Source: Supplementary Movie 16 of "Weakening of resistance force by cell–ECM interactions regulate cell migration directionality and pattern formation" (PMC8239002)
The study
The authors use microfabrication, optical tweezers, magnetic beads and mathematical models to study how the extracellular matrix around epithelial cells affects their collective migration and the shapes they form. The cells are mainly normal human bronchial epithelial (NHBE) cells.

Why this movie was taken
It tests the effect of local matrix stiffness in 3D culture. A dense NHBE clot (the large dark mass) was placed at the boundary between two joined Matrigel regions, with human umbilical vein endothelial cells (HUVECs) dispersed in the gel around it. A scratch on the dish, which should be the vertical band, held the two gels apart before curing; cells can cross the boundary. According to the matching figure, the left gel contains 0.5 mM genipin, a cross-linker that stiffens it, and the right gel has none; the movie itself does not label the sides. Phase-contrast time-lapse, no fluorescent marker. The printed clock runs from 0:10 to 50:00, read as hours:minutes. The scale bar has no printed length.

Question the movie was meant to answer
How do the shape and position of the clot change over time on each side of the boundary?

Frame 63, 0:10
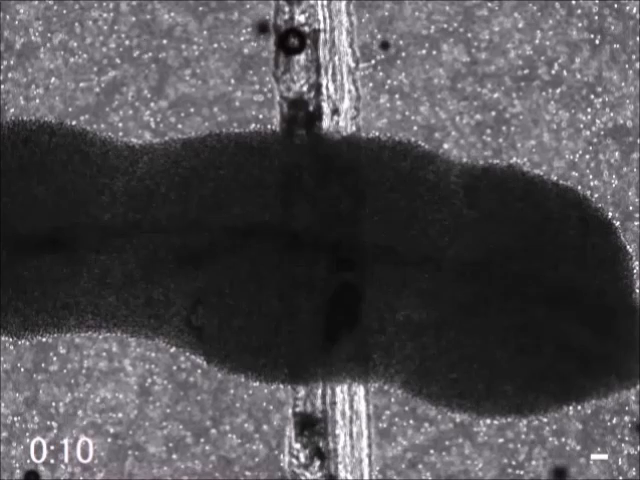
A dense mass of bronchial epithelial cells lies across the junction of two Matrigel regions, exposing one continuous tissue to two mechanical environments. NHBE cells are known to hold together through cadherin junctions and to grip matrix laminin and collagen IV through integrins, while actomyosin pulls on both. Neighbour adhesion and cortical tension favour rounding and compaction; traction on the gel favours spreading and invasion. In other work, HUVECs embedded alone in Matrigel stayed quiescent and formed no structures, yet their soluble factors made a human bronchial cell line branch (PMC3002372), so here they are probably signalling partners more than cord builders. Genipin cross-links protein amines; 0.5 mM raised Matrigel's viscosity about 1.9-fold and curbed its deformation by contractile epithelium (PMC4571640). The gel on the left, if oriented as in the matching figure, should therefore yield less. The experiment asks whether that difference biases where the clot spreads, retracts or moves.

At 0:10 the clot has barely begun to respond. It is too thick to transmit much light, its margin is smooth and broadly lobed, and no multicellular strands enter either gel. It has a rounded end in the presumed softer gel but continues out of view in the stiffer one, so its starting geometry is already asymmetric. The HUVECs are mostly scattered, rounded, bright dots on both sides, without an evident network, as expected soon after embedding.

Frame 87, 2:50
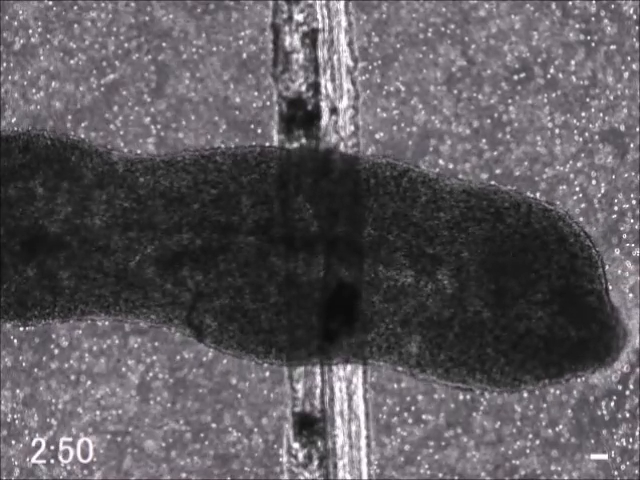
The bronchial cells are compacting as one tissue, with contraction and cohesion outweighing spreading. Over 2 h 40 min the clot's flanks draw inward in both gels, and its free end pulls back and tapers. The narrowing is somewhat greater in the presumed softer gel, roughly a fifth of the width against a tenth or so at the far end in the stiffer gel. A compliant matrix yielding more to the pull would fit, but a free end can also retract more easily than a segment continuing out of view, so stiffness is not yet separable from geometry.

The grainy margin becomes a smooth, sharp contour, as expected if cadherin contacts mature and cortical actomyosin tenses the surface, though focus may contribute. The interior also transmits more light: probably tighter packing that leaves fewer scattering gaps, or thinning, since compaction alone need not brighten it. No strands invade either gel, and HUVECs remain mostly rounded and scattered, so an endothelial network is not needed for this early contraction.

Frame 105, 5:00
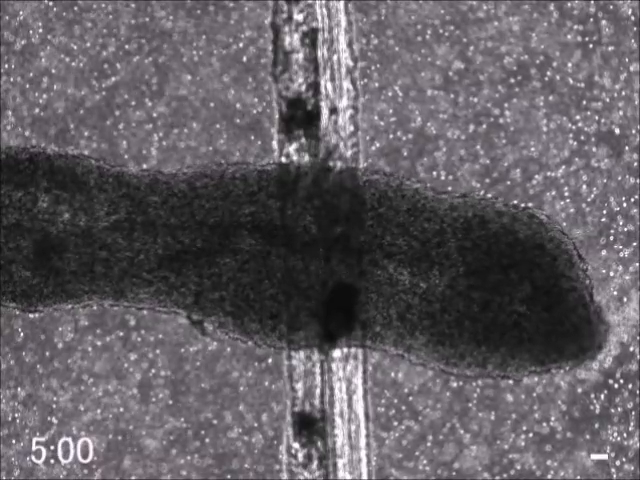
The bronchial clot keeps contracting, now almost equally in both gels. It narrows by about 15% in the presumed stiffer gel and at the junction and by about 13% in the presumed softer one, while its free end steadily withdraws. The earlier asymmetry therefore does not persist, which weakens a simple stiffness explanation and favours tissue-wide actomyosin tension and cohesion over spreading.

No cleared gap opens as the clot withdraws. HUVEC-bearing gel fills the vacated space, and beyond the free end the cells appear drawn inward with it, so the epithelium is probably pulling matrix through its adhesions, though gel recoil could contribute. A small projection stays on the lower flank as the margin retreats past it, suggesting a local anchor.

The sharp contour was not lasting: the margin is now scalloped with a paler rim around a dense core. Surface cells may be bulging or loosening, or the shrinking surface may be buckling. No invading strands are visible.

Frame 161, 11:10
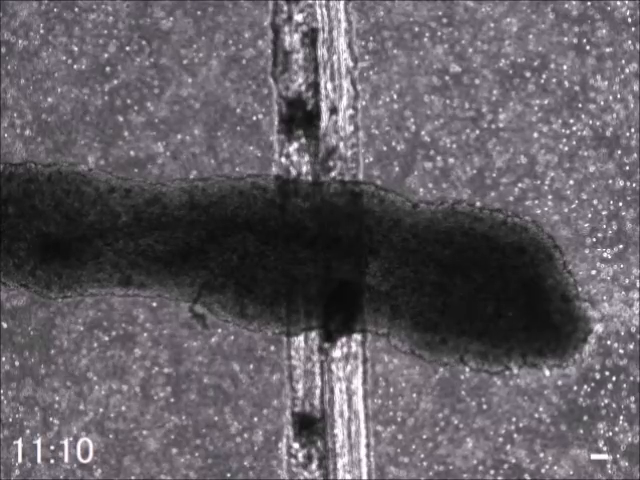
The bronchial clot is still contracting, but more slowly, as if tissue tension is nearing balance with resistance from the packed cells and gel. Over 6 h 10 min it narrows by about 14–19% in the presumed stiffer gel, 17% at the junction, and only 7–12% toward the free end. Most of the free end's withdrawal comes before about 8:00. The softer side is therefore not contracting more.

Instead, a shallow waist forms just beyond the junction and the free end becomes a blunt lobe, consistent with cohesion and surface tension rounding it. The earlier interior clearing has reversed: the core darkens, probably because the tissue thickens or packs as its footprint shrinks, while a paler scalloped rim persists.

The flank projection becomes a thin tether as the margin leaves it, supporting local anchorage. The HUVECs beyond the free end are carried inward about as far as the lobe itself withdraws, and those along both flanks also shift toward the clot. The surrounding gel therefore still moves with the tissue well beyond its edge, probably because contracting cells haul it through their adhesions; in other work Matrigel beads moved toward contractile epithelium and nearly stopped when Rho-kinase was inhibited (PMC4571640). The HUVECs remain mostly rounded, without a network, and no epithelial strands invade.

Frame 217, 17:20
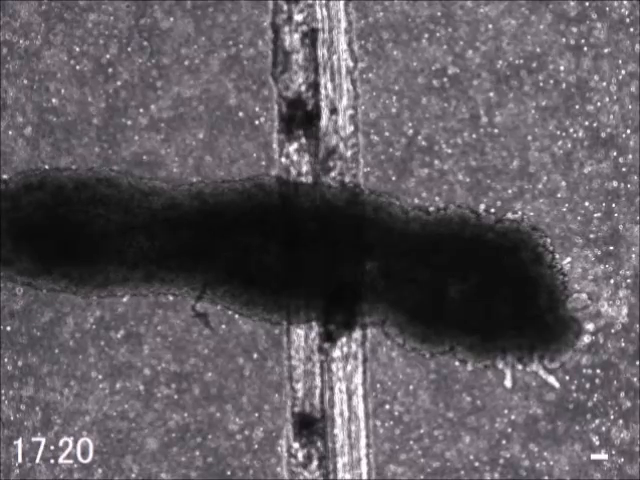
The bronchial clot now appears to be switching locally from pure compaction to invasion, and only in the presumed softer gel. Two bright fingers grow steadily outward from the lower flank near the free end, starting from tiny points already at the margin at 11:10. Their tips advance into gel while the margin behind them slips back, so they are actively extending, not being left behind like the flank tether in the stiffer gel. They are far longer than a single rounded HUVEC, and another movie of this study shows NHBE cells sending out similar branches behind a leader cell at the tip, so they are probably epithelial sprouts driven by integrin traction, perhaps with matrix degradation. The HUVECs more likely act through soluble signals: in other work such factors induced bronchial branching while the HUVECs stayed quiescent (PMC3002372). Without a marker, some HUVECs at the fingers cannot be excluded.

The main mass still contracts, by roughly 8–10% on both sides, and its core darkens further, consistent with thickening. HUVECs beyond the lobe keep being drawn toward it, so the sprouting tissue still pulls on its matrix. The free lobe's rim becomes knobbly, with a pale rounded body beside its end and small bright protrusions by 17:20. A softer gel permitting invasion would fit, but free-end geometry could also favour it.

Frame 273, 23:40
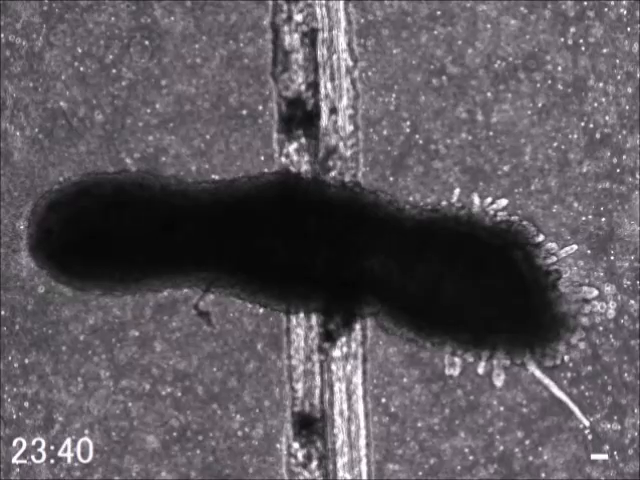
The bronchial clot now behaves differently at its two ends: it invades the presumed softer gel but retracts as a smooth, cohesive tissue in the presumed stiffer one. By about 19:30–20:30 the stiff-side end withdraws into view, then recedes steadily as a rounded cap without sprouts, while its core darkens. A small round body beside this cap shifts inward with it, so the epithelium probably drags adherent matrix locally.

In the softer gel, blunt buds multiply around both flanks and the tip of the lobe. One finger roughly triples in length, its tip advancing while its base recedes; its neighbour barely advances but thickens. Small bright bodies ahead of the long finger move toward its tip as it comes, and HUVECs beyond the lobe are drawn in at least as far as the lobe withdraws, so the invading cells are probably reeling in matrix as they advance. Integrin-guided leader migration with followers joining could explain this, as in this study's other NHBE branching movie, although HUVEC contributions remain possible.

Because both ends are now visibly free, having a free end alone no longer explains the invasion. Genipin probably limits matrix yielding or degradation, but altered adhesion or gel chemistry could contribute. The HUVECs still form no evident network.

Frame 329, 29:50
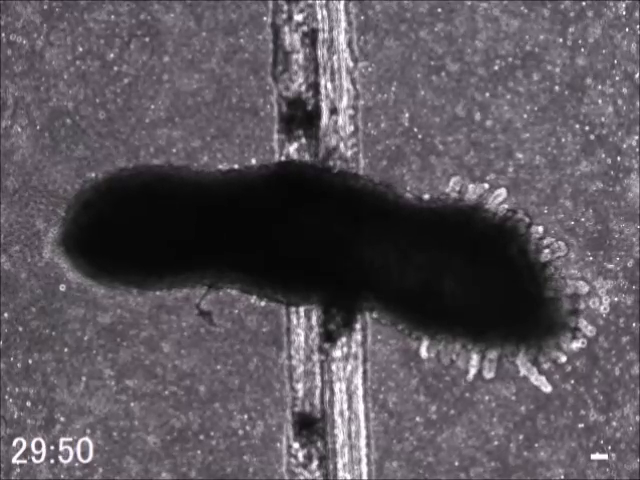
The clot is now shortening almost entirely from its presumed stiffer end. That rounded cap recedes steadily by about 6% of the clot's length, while the soft-side lobe barely withdraws and neither lobe narrows much. The footprint's centre therefore shifts toward the softer gel. Beyond the budding lobe, HUVECs are drawn inward farther than the lobe itself withdraws, as if integrin-bearing buds haul in a yielding matrix. Ahead of the smooth cap, gel close to the tissue follows it only in part and, by the end of the interval, gel somewhat farther out barely moves. That difference would fit cross-linked Matrigel deforming less. Bulk cell transport across the junction is not evident.

The small body beside the cap moves inward too, but not as far, while the nearby flank tether's foot hardly moves. A brighter, grainier zone develops ahead of the cap, consistent with adherent matrix being stretched or densified locally.

In the softer gel, the longest finger peaks just before 24:00, then loses about half its length, mostly before 27:40. It widens so that its projected area hardly changes until about 26:40, so its cells probably pile back toward the clot instead of dying or leaving. The tip stays rounded as it retreats and leaves a small bright body in the gel. In another movie of this study a branch recoils and thickens in this way after its leader breaks off; here no detachment is resolved, so lost grip is a guess. Short, broad buds persist and new ones emerge along the lower flank. The HUVECs still form no evident network.

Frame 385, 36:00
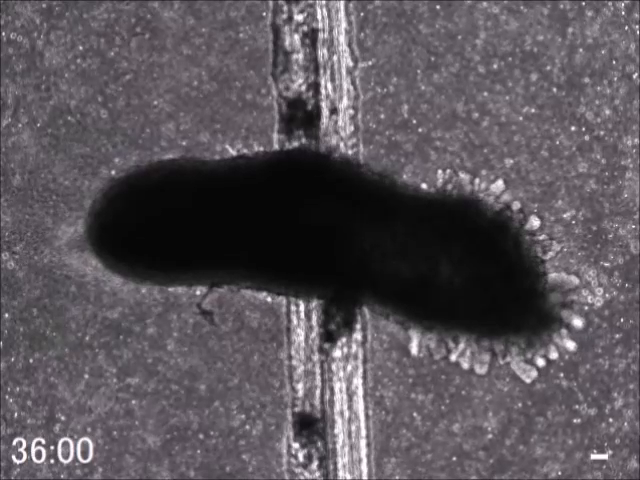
The bronchial clot keeps shortening mainly from its presumed stiffer end. The cap recedes steadily by about 5% of the clot's length, while the soft-side lobe withdraws by roughly 2%. The tissue does not narrow and may widen slightly, so this now resembles rounding under cohesion and tension more than overall compaction. The body also creeps sideways along the junction while the tether's foot stays put. That tethered flank moves least in the stiffer gel, so uneven anchorage probably steers the pull.

A bright, grainy wedge lengthens where the cap has withdrawn, probably adherent matrix that is strained or left remodelled.

In the softer gel, the longest finger shortens further and swells into a blunt club, while other buds broaden and small ones extend toward the junction. Traction apparently maintains buds without net outward advance. Tiny bright spikes also appear on the stiff-side flank near the junction, so protrusion there may be suppressed, not abolished, although attached HUVECs are possible.

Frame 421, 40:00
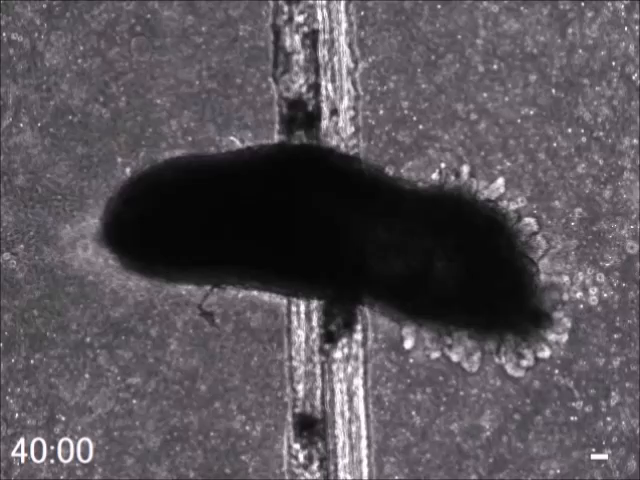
The bronchial clot is now pulling in from both ends, and the buds in the presumed softer gel are losing ground with it. The stiff-side cap recedes steadily by roughly 3% of the clot's length, while the opposite lobe withdraws by about 2%. The cap still leads, but the lobe is giving way faster than before, so any anchorage by its buds is probably weakening. HUVECs beyond the lobe now move inward less than the lobe does, as if the tissue is starting to slip past its matrix.

The finger that was once longest is drawn further back, and several neighbours lose their elongated shape and crowd into broad, rounded knobs. Cohesion and cortical tension are probably overcoming leader traction there. A pale bud at the lobe's tip also fades into grainy material and small round bodies, so it may be retracting, shedding cells or leaving focus.

The body still bows sideways along the junction without narrowing, and the tether's foot stays put. The bright zone persists ahead of the cap; its far part no longer follows the tissue, so some of it is probably remodelled matrix or material left behind. The stiff-side spikes do not grow into buds, so the difference in protrusion between the gels holds.

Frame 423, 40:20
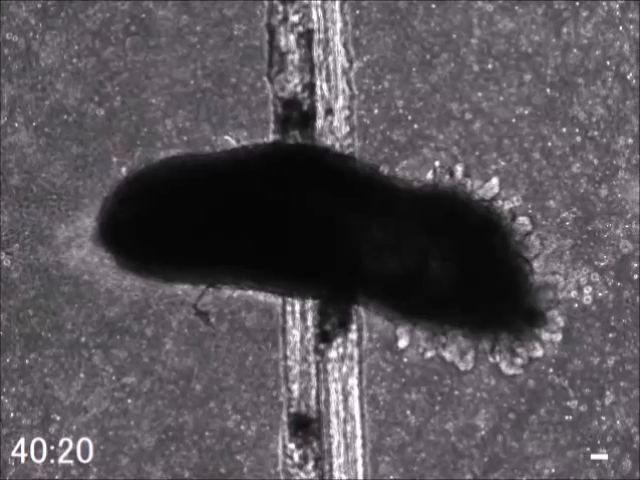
The bronchial clot does not visibly change over these 20 minutes. The tissue, the scratch, the tether's foot and the surrounding HUVECs all shift together between 40:10 and 40:20, so this is movement of the dish or stage, not migration toward the stiffer gel. Relative to the junction, the stiff-side cap and the soft-side lobe hold their positions, and the buds keep their rounded shapes and spacing without clear extension or retraction.

At the recent pace of a few percent of the clot's length in four hours, contraction over this interval would be too small to resolve, so this is not evidence that it has stopped. It does show that no anchor has suddenly failed and that the tissue has not recoiled. Actomyosin tension, cohesion and matrix resistance are probably close to balance on this timescale, with slower remodelling of cells and gel setting the longer-term shape change. The buds remain largely confined to the presumed softer gel.

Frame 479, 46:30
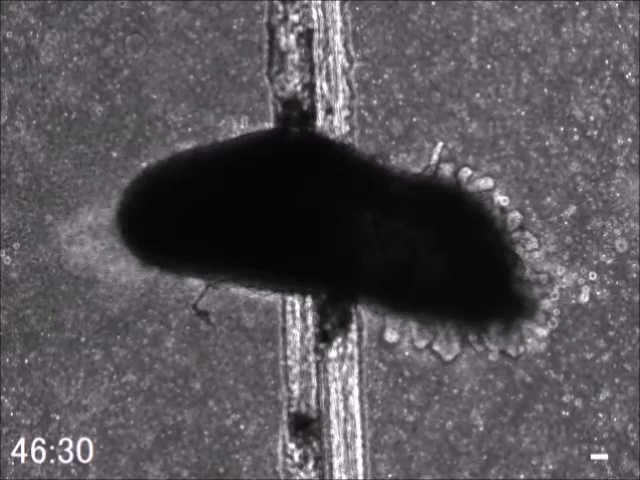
The bronchial clot keeps shortening from both ends, with its presumed stiffer end clearly in the lead. The smooth cap recedes steadily by about 5% of the clot's length, against roughly 2% for the soft-side lobe, so weak anchorage by the buds remains possible.

The tissue is also bending. It widens by about 5% at the junction, where its upper flank rises into a peak along the scratch, while the cap narrows slightly. The soft-side body shifts the same way, but the tether's foot stays nearly fixed. Cohesion and actomyosin tension are probably drawing cells toward the middle, with uneven anchorage or an easier path along the scratch steering the bulge.

In the softer gel, lower-flank buds are carried inward with the margin and many others round up. One slender upper finger advances, though mostly because the body moves with it. On the stiff side, the tiny spikes fade without forming buds, and a bright speck moves inward with the cap, so it is probably attached to the tissue. The grainy wedge lengthens because its inner edge follows the cap; the grains within it stay almost still. The cap is therefore no longer visibly dragging the gel ahead of it but slipping away, leaving behind matrix, cell remnants or an emptied track. Gel beyond the soft-side lobe also lags well behind the margin, so adhesion or transmitted force has probably weakened at both ends.

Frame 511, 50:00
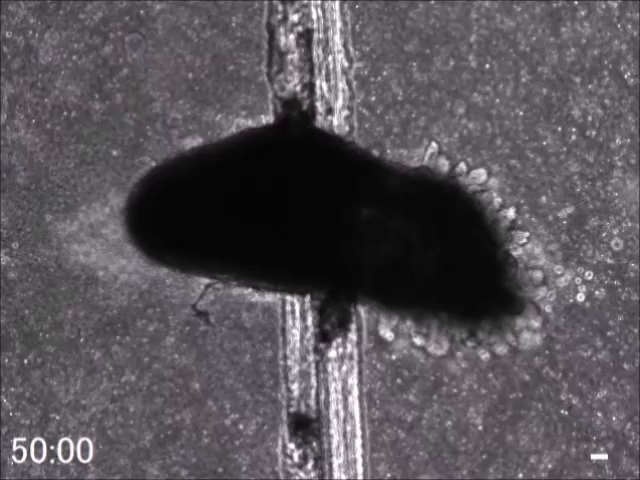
The bronchial clot is still contracting at the end of the recording, again from both ends. The smooth cap in the presumed stiffer gel recedes steadily by about 2% of the clot's length, and the opposite lobe by about 2–3%, so the stiff-side bias seen at 46:30 has faded. The peak along the scratch creeps further up against the dark lump there, which does not move, while the tether's foot stays nearly fixed. The grains left ahead of the cap again stay in place as it withdraws. This fits a cohesive, actomyosin-tensed tissue rounding toward its middle around uneven anchors and sliding past gel it hauled earlier.

In the presumed softer gel, most buds ride inward with the margin, and the slender upper finger shortens and thickens. One bud on the lobe's end becomes more pointed, so leader activity probably persists without net invasion.

Over 50 h, both sides contract, but budding is largely confined to the softer side. Genipin limiting matrix yielding or degradation could explain this, but its chemistry, clot geometry and HUVEC signals remain unresolved. The HUVECs form no evident network, and roughly 40% fewer bright dots are distinguishable than at the start in both gels, so some may have died, dimmed or left focus.

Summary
The bronchial epithelial clot behaves as one cohesive tissue in which contraction, probably driven by actomyosin and cadherin adhesion, opposes integrin-based traction on the gel. From 0:10 to 11:10 contraction dominates. The clot narrows by roughly 35–45% on both sides of the junction, its soft-side end (sides inferred from the figure) withdraws, and HUVEC-bearing gel is carried inward with it. By 17:20 fingers extend from that lobe, and by 23:40 buds surround it. The stiff-side end enters view at about 19:30–20:30 and recedes as a smooth cap almost without protrusions. The longest finger peaks just before 24:00, then shortens and thickens by 29:50, and by 40:00 many buds have become rounded knobs that later ride inward with the margin. Between 29:50 and 50:00 the clot loses about a fifth of its length, with the cap withdrawing about twice as far as the opposite lobe. The junction widens as the tissue rounds and bends along the scratch. HUVECs surround the clot throughout but form no evident network; other work suggests they promote bronchial branching through soluble factors (PMC3002372).

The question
Partly answered. On the presumed stiffer side, the clot narrows, retracts as a smooth rounded cap and barely buds. On the presumed softer side it also narrows and withdraws, but less over the last 20 h, and carries a persistent fringe of buds (29:50, 40:00, 50:00). Because the cap retracts further, the footprint shifts modestly from stiff toward soft, ending with slightly more length on the softer side. This comes from unequal shortening; cell transport across the junction is not shown. The early frames (0:10, 11:10) show similar narrowing on both sides, but the stiff-side end is out of view. One clot with unlabelled sides cannot establish stiffness as the cause.

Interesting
The buds extend, then shorten and round rather than becoming lasting branches. The longest finger keeps its projected area while it first shortens, so its cells probably pile back toward the clot. In another movie of this study an NHBE branch recoils and thickens after its leader cell breaks off; here lost leader grip is likely but not seen. I am confident of the reversal, moderately confident that the buds are NHBE, and unsure of the cause. Labelling NHBE cells and HUVECs separately, then ablating a leader or inhibiting myosin or matrix metalloproteinases, would test this.

The gel moves differently at the two ends. From 23:40 to 29:50 HUVECs beyond the budding lobe are drawn in farther than the lobe withdraws, whereas gel ahead of the cap follows only in part. After about 40:00 the grains in the bright zone ahead of the cap stay still while the cap recedes, so the zone is probably left behind instead of being stretched. Genipin is known to make Matrigel deform less under contractile epithelium (PMC4571640), which would fit. The movements are measured; the zone's composition is unknown. Embedded beads, laminin staining, a nuclear label and laser cutting of the zone would separate matrix from cells left behind.

After 29:50 the clot widens by about a fifth at the junction and peaks along the scratch, while the tether's foot hardly moves. The groove or gel interface may offer less resistance, or uneven anchors may steer rounding. I am moderately confident in scratch guidance. Equal gels with and without a scratch, and cutting the tether, would test it.

